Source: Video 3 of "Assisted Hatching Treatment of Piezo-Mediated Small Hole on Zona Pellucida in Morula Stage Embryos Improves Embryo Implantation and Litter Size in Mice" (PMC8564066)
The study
The authors use a piezo-driven micropipette to open or thin the zona pellucida (ZP, the coat around the embryo) of mouse embryos, a procedure called assisted hatching. They compare four treatments (small hole, 10 µm; large hole, 40 µm; small thinned area, 40 µm; large thinned area, 80 µm) at the two-cell, four-cell and morula stages, and follow later development.

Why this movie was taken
It is a representative example of the small area thinner (ST) treatment on a two-cell embryo flushed from the oviduct of a superovulated CD1 female. Single greyscale view, apparently transmitted light, with no fluorescent marker. The wide holding pipette is on the left and the narrow, blunt operation pipette (about 5 µm outer diameter) on the right. The method is continuous piezo pulses combined with movement along the ZP surface; each operation took no more than 30 s. A label "ST = 40 µm" is present in the last frame. Scale bar 50 µm. Frame interval and playback speed are not stated, and no clock is printed.

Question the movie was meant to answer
How is the ST treatment carried out, and what visibly happens to the ZP and the embryo inside it during the manipulation?

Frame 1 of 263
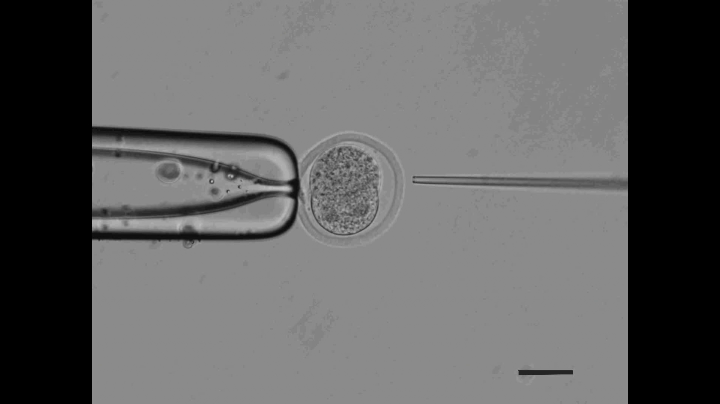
A two-cell mouse embryo sits inside its zona pellucida (ZP), an acellular, elastic coat of cross-linked glycoprotein filaments (ZP1–3 in mouse) secreted during oocyte growth. The coat keeps the blastomeres together before they adhere tightly at compaction, and it protects them in the oviduct. Later, blastocyst expansion and proteolysis normally thin and breach it so the embryo can hatch and implant. Assisted hatching weakens the coat in advance. Here the piezo-driven pipette should erode a 40 µm stretch of the outer ZP without piercing it, which tests whether the matrix can be thinned mechanically while the cells beneath stay unharmed.

At this point the embryo is untreated. Suction from the holding pipette anchors it by the ZP, and the blunt operation pipette waits just outside the opposite side, not yet touching. The ZP is a continuous, fairly even pale ring, roughly 8–10 µm thick by the scale bar, with no visible gap. The two blastomeres lie one above the other, their boundary marked by a shallow notch, with smooth outlines and granular cytoplasm that give no sign of lysis. A clear perivitelline space separates them from the ZP on the operating side, probably giving the coat room to deform before the cells are pressed.

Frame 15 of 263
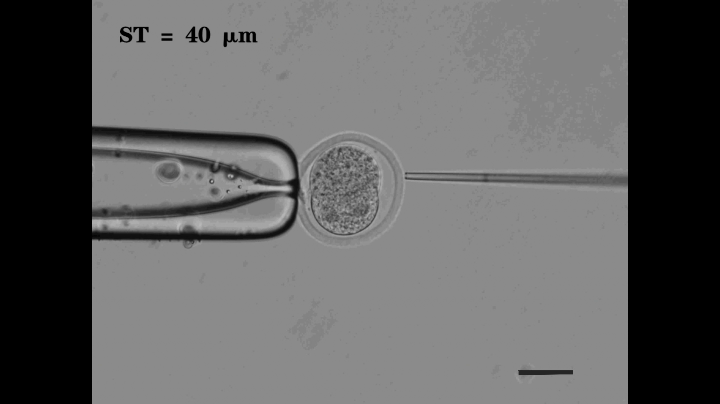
The ZP is still intact and not visibly loaded, because the operation pipette has only just reached its outer face. The tip advanced about 7 µm, mostly in the last few frames, and shifted slightly sideways along the coat. It now meets or nearly meets the ZP's outer edge opposite the holding pipette. An elastic glycoprotein matrix pushed by a 5 µm tip should dimple, yet the ring keeps its curvature and thickness there, so any contact is very light. Nothing yet shows that piezo pulses have begun.

The operator is probably setting the tip at the surface so that its rim will cut the outer filaments as it sweeps along the coat, rather than driving straight through as for a hole. The blastomeres keep their outline and granularity, and the perivitelline space is undiminished, so no force has visibly reached the cells.

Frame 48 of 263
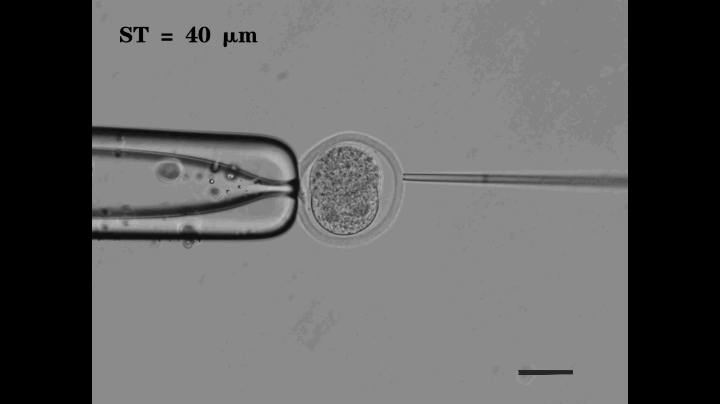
The ZP keeps its overall shape and thickness while the operation pipette is seated in its outer rim. Over these 33 frames the tip gained only about 2 µm toward the embryo and slid about 1 µm along the coat, so its mouth now lies roughly 1.5 µm inside the coat's outer edge. The inner face behind it has not moved, and no groove or shed material is visible. The outermost matrix is therefore either slightly compressed or merely overlapped by the glass in projection. In mouse and human coats the outer fibrils run parallel to the surface and are less densely packed than the inner ones (PMC8391237), so a shallow dent there could well be absorbed locally.

The slow adjustment probably sets how deeply the rim will bite. Too little contact would let the tip skate over the hydrated outer filaments, while too much would turn thinning into a hole. Both blastomeres and the perivitelline space are unchanged, and the embryo is completely still on the holding pipette, so nothing yet suggests that piezo pulses have begun.

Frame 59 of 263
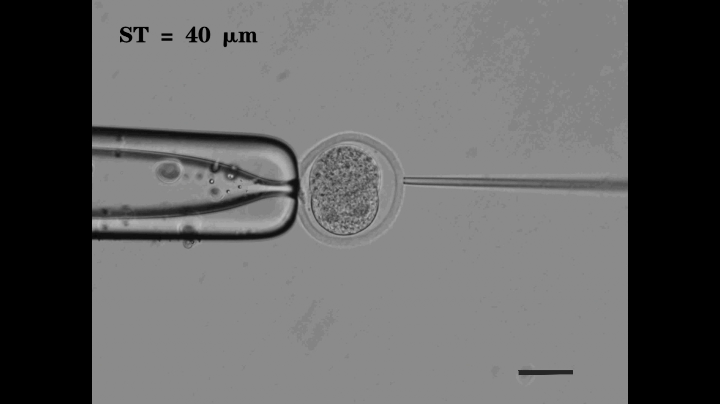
The embryo responds to the pipette for the first time, so piezo pulses may well have started here. After lying still for 48 frames, cells and coat jump together by about 0.2 µm at frames 49–50, just before the tip starts to slide. The blastomere pair then begins to turn inside the coat, by roughly half a degree by the end of the interval. The holding pipette does not move, so this is the embryo and not the stage.

The tip slid about 3 µm along the outer face, mostly in the second half, with almost no further advance. Where it had been resting, the bright line that marks the coat's outer surface has not come back to full strength. That line is light bent at a smooth boundary, so a weaker one suggests that the surface is becoming rough or loosened, although the tip is still close enough to disturb it. The stroke could be the start of the thinning sweep or a last alignment. The inner face of the coat shows no dent, and the cells keep their outlines, so the disturbance is very small.

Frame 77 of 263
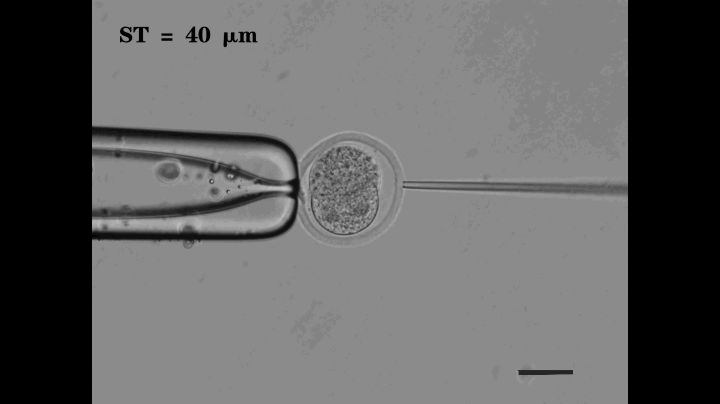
The zona pellucida is now marked where the tip first rested, which makes this more probably a working stroke than an alignment. The operation pipette has crept another 4 µm along the outer face without advancing. The patch it left behind keeps an outer bright line about a third weaker than before, while untouched arcs are little changed. Brushing by smooth glass should leave no such trace, so the outer fibrils there have probably been roughened or loosened. Depth cannot be read from this contrast, because the coat's thickness at that patch has not measurably changed.

The tip stays 1.5–2 µm inside the outer edge, and the inner face is not dented, so most of the coat remains unloaded. The blastomere pair turns a little further, in a small step at frames 68–69, to about one degree in all. The turn is opposite to the direction in which the sweep would drag the embryo, so it is probably settling or vibration and not shear passed through the coat. Neither cell is indented or changes its outline.

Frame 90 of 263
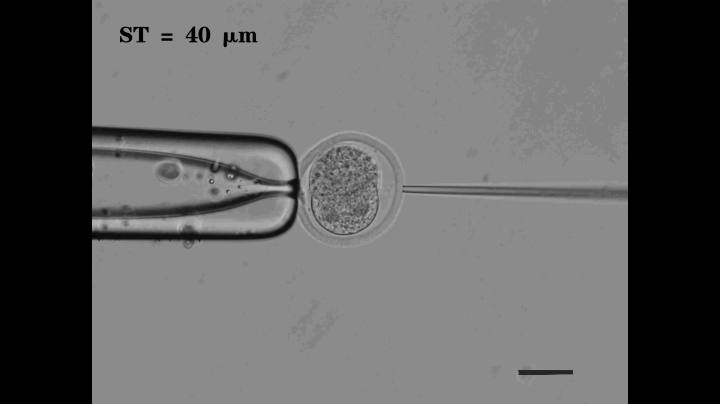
The zona pellucida continues to lose surface smoothness along the path, with the operation pipette sliding another 4 µm along its outer face in the same direction and without advancing. The outer bright line behind the tip is patchily weaker, by about a fifth to a third in most places, while the arc ahead of it is still at full strength. The change therefore follows the tip and is not a drift of focus. The tip now lies almost exactly opposite the holding pipette's opening, where an inward push would be met by the support, so whether it stops here or carries on should show if alignment is still part of the aim.

Since the slide began the tip has covered roughly 11 µm, over a quarter of the intended 40 µm. The coat keeps its thickness and inner contour, so the loss is superficial at most. In the perivitelline space facing the tip, faint material has begun to flicker more than before, as if the fluid were being stirred. Piezo vibration passing through the coat would do this without any visible deformation. The cells keep their outlines.

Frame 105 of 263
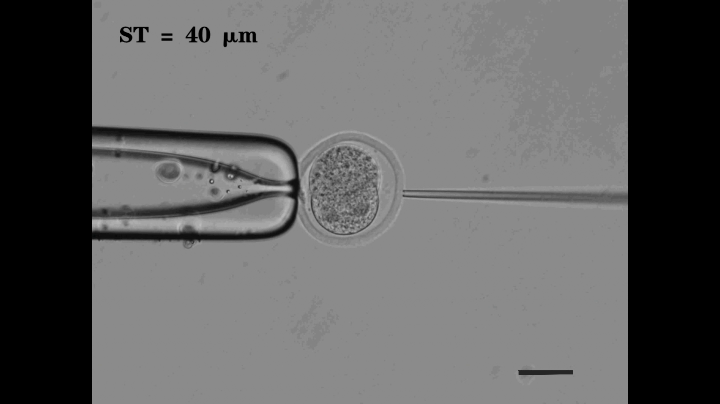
The zona pellucida is being worked by a slow thinning sweep. The operation pipette slid steadily another 4 µm or so along its outer face and passed the holding pipette's axis without pausing or pushing in, as an operator lining up for a push would not do. The coat behind it keeps an outer bright line about a quarter to a third weaker than before, so the surface left by the tip is probably rougher or looser than the smooth one ahead.

The stroke now spans roughly 15 µm, over a third of the planned 40 µm. The tip stays within the outer 1–2 µm of the coat, so any cutting is confined to the outermost filaments. Piezo pulses would probably break the matrix in very small steps, leaving deeper cross-linked layers to hold the coat's shape, which would explain why neither a groove nor debris is resolved. Small dark granules now show in the perivitelline space beside the tip, where the fluid flickers more than at the start. They are probably existing material stirred into focus by vibration. The coat does not dent, and the blastomeres have turned by only about one degree in all.

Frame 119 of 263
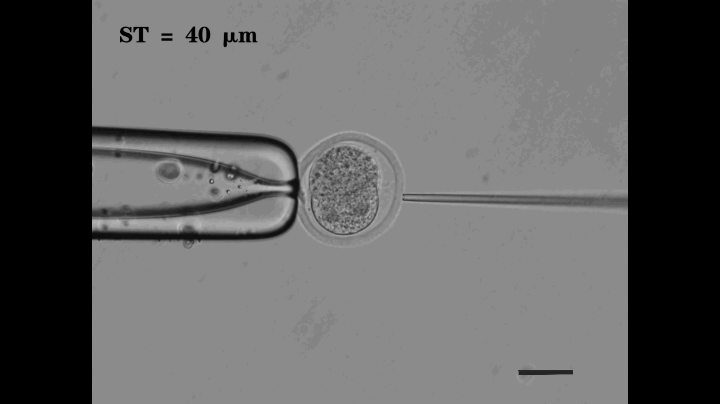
The zona pellucida (ZP) continues to be altered along the sweep, but the bite is getting shallower. The operation pipette slid another 3–4 µm along the outer face in the same direction without advancing, bringing the stroke to about 19 µm, nearly half the planned 40 µm. Its rim has gone from nearly 2 µm inside the outer edge to less than 1 µm.

Geometry explains this. Near the point facing the tip, the coat is almost flat to a straight sweep, but about 20 µm to either side it would curve away by roughly 4 µm. To keep cutting there, the operator would have to push in to follow the curve, or the tip would lose contact. That correction has not appeared yet. Behind the tip the coat's outer bright line stays about a quarter weaker than before, so the surface change lasts after the glass has moved on. Thickness is unchanged, and no debris is resolved. The perivitelline granules beside the swept arc are more restless, roughly twice as variable as at the start, while fluid beyond the sweep is not. Vibration is therefore probably crossing the coat, yet the cells keep their shape.

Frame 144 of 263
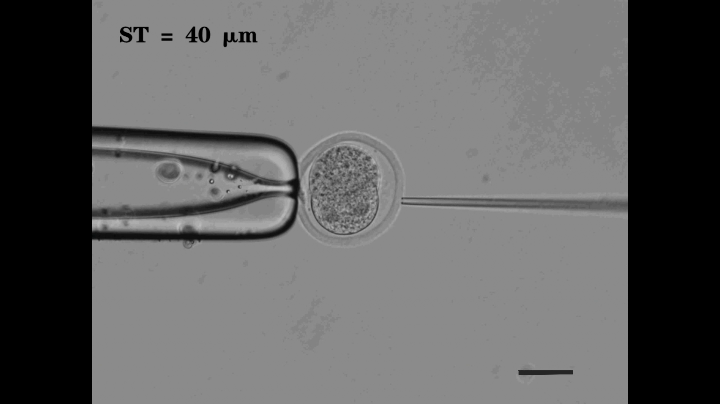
The zona pellucida (ZP) receives its first inward correction, which restores the bite that the curve had been taking away. The operation pipette slid about 1.5 µm, then almost stalled between frames 130 and 142, with its rim less than 0.5 µm inside the outer edge. During that pause it moved straight in by nearly 1.5 µm, around frames 137–139, and only at the end resumed sliding by about 1.5 µm. The operator seems to have reset the depth before carrying on.

The rim is again about 1.5 µm into the outer filaments, as it was early in the sweep, and not deeper. Pulsing in one place would break more cross-links than a quick pass, but the pause may also have been hesitation. The stroke now spans about 22 µm, over half the target. Behind the tip the outer bright line remains about a quarter weaker, while no groove, dent of the inner face or debris is resolved. The perivitelline granules are still being stirred beside the swept arc. The blastomeres keep their outlines and do not jump with the inward step, so that push has not visibly reached them.

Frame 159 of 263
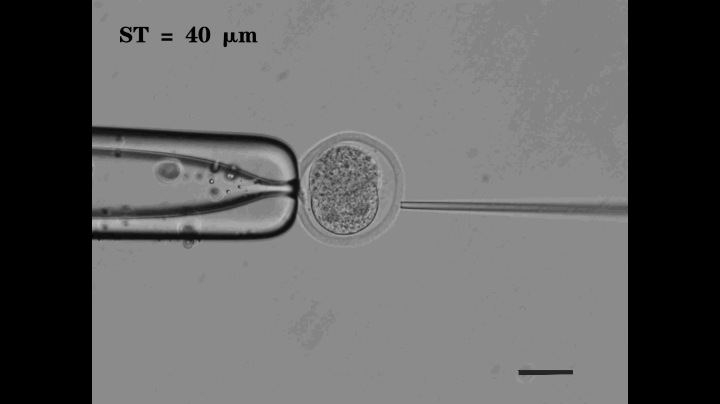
The zona pellucida is now being followed along its curve, as a controlled thinning sweep requires. The operation pipette slid another 4 µm in the same direction and edged in by a little under 1 µm. Some 15–16 µm from the holding pipette's axis, that is roughly how much further the coat curves away over this stretch, so this inward movement mainly keeps the bite depth constant.

The rim sits within the outermost 1–2 µm of the coat, leaving most of its thickness to bear load. If filaments are being cut, the intact inner layers would explain why the ring neither buckles nor gapes. The stroke is now about 26 µm of the intended 40 µm. Along it the coat's outer bright line stays about a quarter weaker than before the tip passed, with the arc ahead still unchanged. This lasting loss of a smooth boundary supports abrasion of the outer fibrils, although no trough or debris is resolved. Perivitelline granules beside the swept arc remain unsettled. The blastomeres have crept to a turn of about one and a half degrees since the sweep began, without compression.

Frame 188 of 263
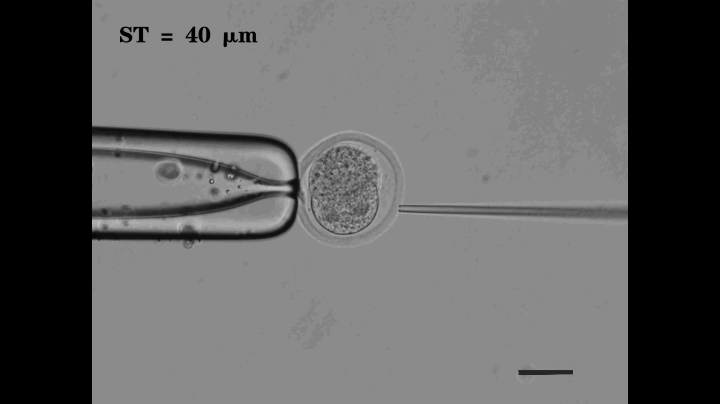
The zona pellucida is still being followed along its curve, but more slowly. The operation pipette slid only another 3–4 µm over 29 frames, mostly in the first half, and moved inward by about 1.5–2 µm. The coat should curve away by only about 1 µm over this stretch, so the rim may be biting slightly deeper, though the excess is close to the measurement limit.

Slower travel could give each patch of matrix more piezo strokes, allowing more filaments to break before the rim moves on. It could equally reflect operator caution: at about 19 µm from the holding pipette's axis, the same push has more leverage to turn the embryo. The coat neither dents on its inner face nor is carried along with the tip, so the contact force remains small relative to the holding suction and the matrix's stiffness.

The stroke now spans roughly 29 µm of 40 µm. The arc behind the tip shows a patchily weakened outer boundary, about 30% down on average, yet no trough or breach is resolved. Stirring of the perivitelline granules is now at its strongest, so vibration probably still passes through the coat, while the cells show no compression.

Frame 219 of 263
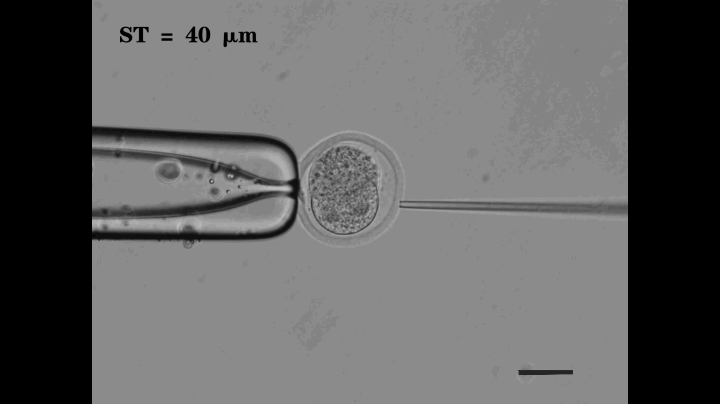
The zona pellucida is worked for a time at the far end of the stroke and then partly retraced. The operation pipette crept only another 1.5 µm until about frame 210, roughly 20 µm from the holding pipette's axis and about 1.5 µm inside the outer edge. It then slid back about 5 µm, mostly in the last few frames. This is its first reversal, so the earlier slowing may simply have been the approach to a turning point.

Going back and forth would suit thinning: each pass could break a shallow layer of cross-links, leaving the inner filaments to carry load. However, the one-way stroke reached about 32 µm, or 37–38 µm including the tip's width, so the target was nearly met and the operator may simply be finishing. The tip moved outward by about 1.5 µm, roughly as the coat's curve requires. The coat shows no trough, breach or drag at the reversal, and its weakened outer boundary along the path persists. The perivitelline granules keep moving beside the swept arc, while the blastomeres keep their outlines.

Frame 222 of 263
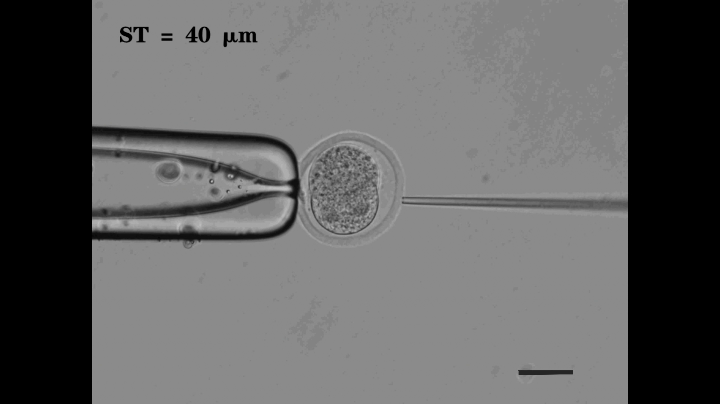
The zona pellucida is now being retraced quickly, so the reversal is becoming a sustained return stroke. Over only three frames the operation pipette slid another 3–4 µm back toward the holding pipette's axis, for a return of about 9 µm. That is several times faster than most of the outward sweep and makes a small position correction less likely.

The tip also backed off by roughly 2 µm, mainly at the end, whereas the coat's curve asks for only about 1 µm. Its rim is therefore less than 1 µm inside the outer edge, so contact is lighter. If piezo pulses are running at a steady rate, a faster and lighter pass gives each patch of matrix fewer and shallower strokes, so it may remove less per pass, or simply return the tip for another cut. The ZP does not drag along or show a resolved trough, and its weakened outer boundary neither recovers nor clearly worsens. The blastomeres keep their outlines.

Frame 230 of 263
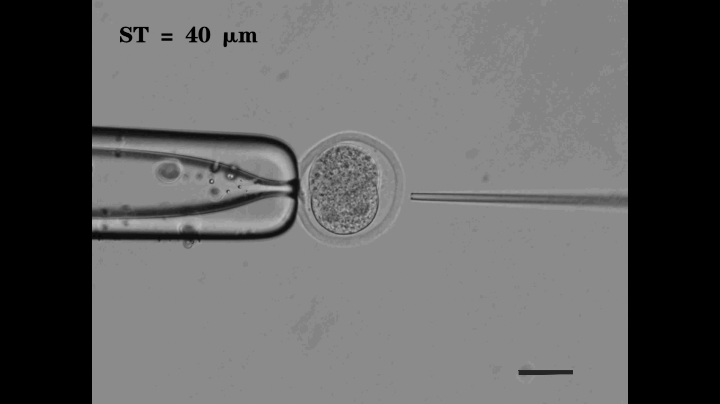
The zona pellucida (ZP) is now released from the pipette, and it shows no recoil but does keep a faint surface scar. The tip slid back another 4 µm, then withdrew about 8 µm, mostly in the last three frames, leaving a clear gap of about 6 µm. The return had covered only 12–13 µm of a path of about 32 µm when contact ended. A full second pass therefore looks less likely than a short back-stroke leading into withdrawal, although another approach is possible.

Unloading tests the coat: an elastically dimpled matrix would spring back, whereas cut or loosened filaments would leave a lasting change. The swept arc, now free of glass, still has a fainter and more diffuse outer bright line, while arcs the tip never touched look as before. The outer fibrils have therefore probably been roughened or loosened for good. The coat keeps its curved edge and its thickness within about 0.4 µm, with no trough, breach or strand following the glass, so any thinning is very shallow, or lies above or below the focal plane. The blastomeres keep their outlines, so neither sweeping nor release visibly harmed them.

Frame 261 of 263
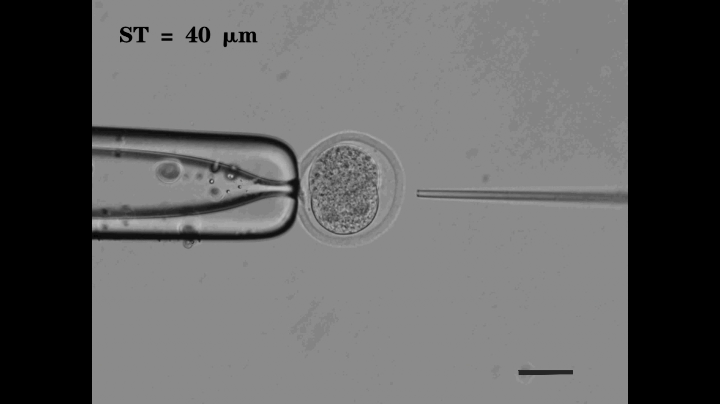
The zona pellucida (ZP) stays stable after release and its surface change persists. The pipette withdrew about another 5–6 µm early in this interval, then stayed parked roughly 12 µm from the coat. The second approach I left open does not come, so the back-stroke was most likely the start of withdrawal.

With the load gone, the coat shows no bulge or spreading gap, and its outer bright line does not recover. It stays about 30% weaker, in patches, over roughly 40 µm, which agrees with the ST label and with a stroke of about 37–38 µm including the tip's width. The outer fibrils are thus probably abraded, while the remaining cross-linked layers still carry the holding suction. The thickness is the same as before within about 0.4 µm, so actual thinning is not shown.

The perivitelline granules grow quieter once the glass is away, as expected if pulses had been stirring them. The blastomeres end about two degrees turned within the coat but keep their outlines and granularity, arguing against immediate lysis but not later harm. Any weakening would probably matter only when blastocyst expansion stretches the coat, which this movie does not test.

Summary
The zona pellucida (ZP) is an elastic, cross-linked glycoprotein coat around two blastomeres, separated from them by a fluid-filled perivitelline space. Its outer fibrils run parallel to the surface and are less densely packed than the inner ones (PMC8391237). Piezo thinning should break these outer fibrils while the inner layers keep the embryo enclosed. No clock is given, so times are frame numbers.

The coat is untouched at frame 1 and reached at about frame 15. By frame 48 the tip is seated about 1.5 µm inside its outer edge. The embryo first jumps, by about 0.2 µm, at frames 49–50, perhaps as pulses start. From then to about frame 206 the tip slides one way for roughly 32 µm, staying in the outer 0.3–2 µm. The bite shallows as the coat curves away, and inward steps from frame 137 restore it. The tip then reverses by 12–13 µm and is clear by frame 230.

The swept ZP keeps its thickness, but its outer bright line becomes about 30% weaker behind the tip and stays so. Granules in the facing perivitelline space are stirred during the sweep and quieten afterwards. The blastomeres turn by about two degrees without compression or lysis. I first weighed alignment and then a second pass; later frames made a single working sweep, then withdrawal, more likely.

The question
The movie answers in large part. It shows how ST is carried out: the embryo is held by suction, the blunt tip is set in the outer ZP (frames 15–48), moved along it and around its curve (about 50–206), reversed briefly (211–225) and withdrawn (from about 226). The path, 37–38 µm including tip width, fits the 40 µm label, which appears by frame 4. Piezo pulses cannot be seen directly.

The outer surface of the ZP is visibly altered along the path: its boundary is fainter and more diffuse, while untouched arcs are little changed (frames 1 and 261). The companion large-thinning movie shows the same change along most of its swept arc. This supports abrasion of outer fibrils. It does not demonstrate a measurable loss of thickness, as any change is below about 0.4 µm in this plane. Both cells keep their outlines, which argues against rupture or immediate lysis but cannot exclude later harm.

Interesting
First, the swept ZP loses a smooth outer boundary without losing resolved thickness (frames 59–261). Fibrils may have been loosened and left in place, or removed in too shallow a layer to measure. I am confident of the change, not of its cause. ZP antibody or lectin staining in three dimensions, electron microscopy and local indentation could separate these.

Second, granules in the perivitelline space facing the tip become restless from about frame 77 and quieten after withdrawal, while fluid beyond the swept sector does not change. The companion large-thinning movie shows the same rise and fall. Piezo vibration passing through the coat is probable, but flow or slight pressure on the coat could also stir them. Sweeping with the piezo off would test it.

Third, the blastomeres turn about two degrees inside a coat that barely rotates, starting at frames 49–50. The turn is opposite to the drag of the sweep, so shear from the moving glass is an unlikely cause; vibration or settling on the holding pipette is a guess. It also shows that the cells are only loosely coupled to the ZP. The wider perivitelline space on the operating side, present from frame 1, may cushion them. Treating embryos at wide and narrow sides, then comparing membrane integrity and blastocyst formation, would test that.

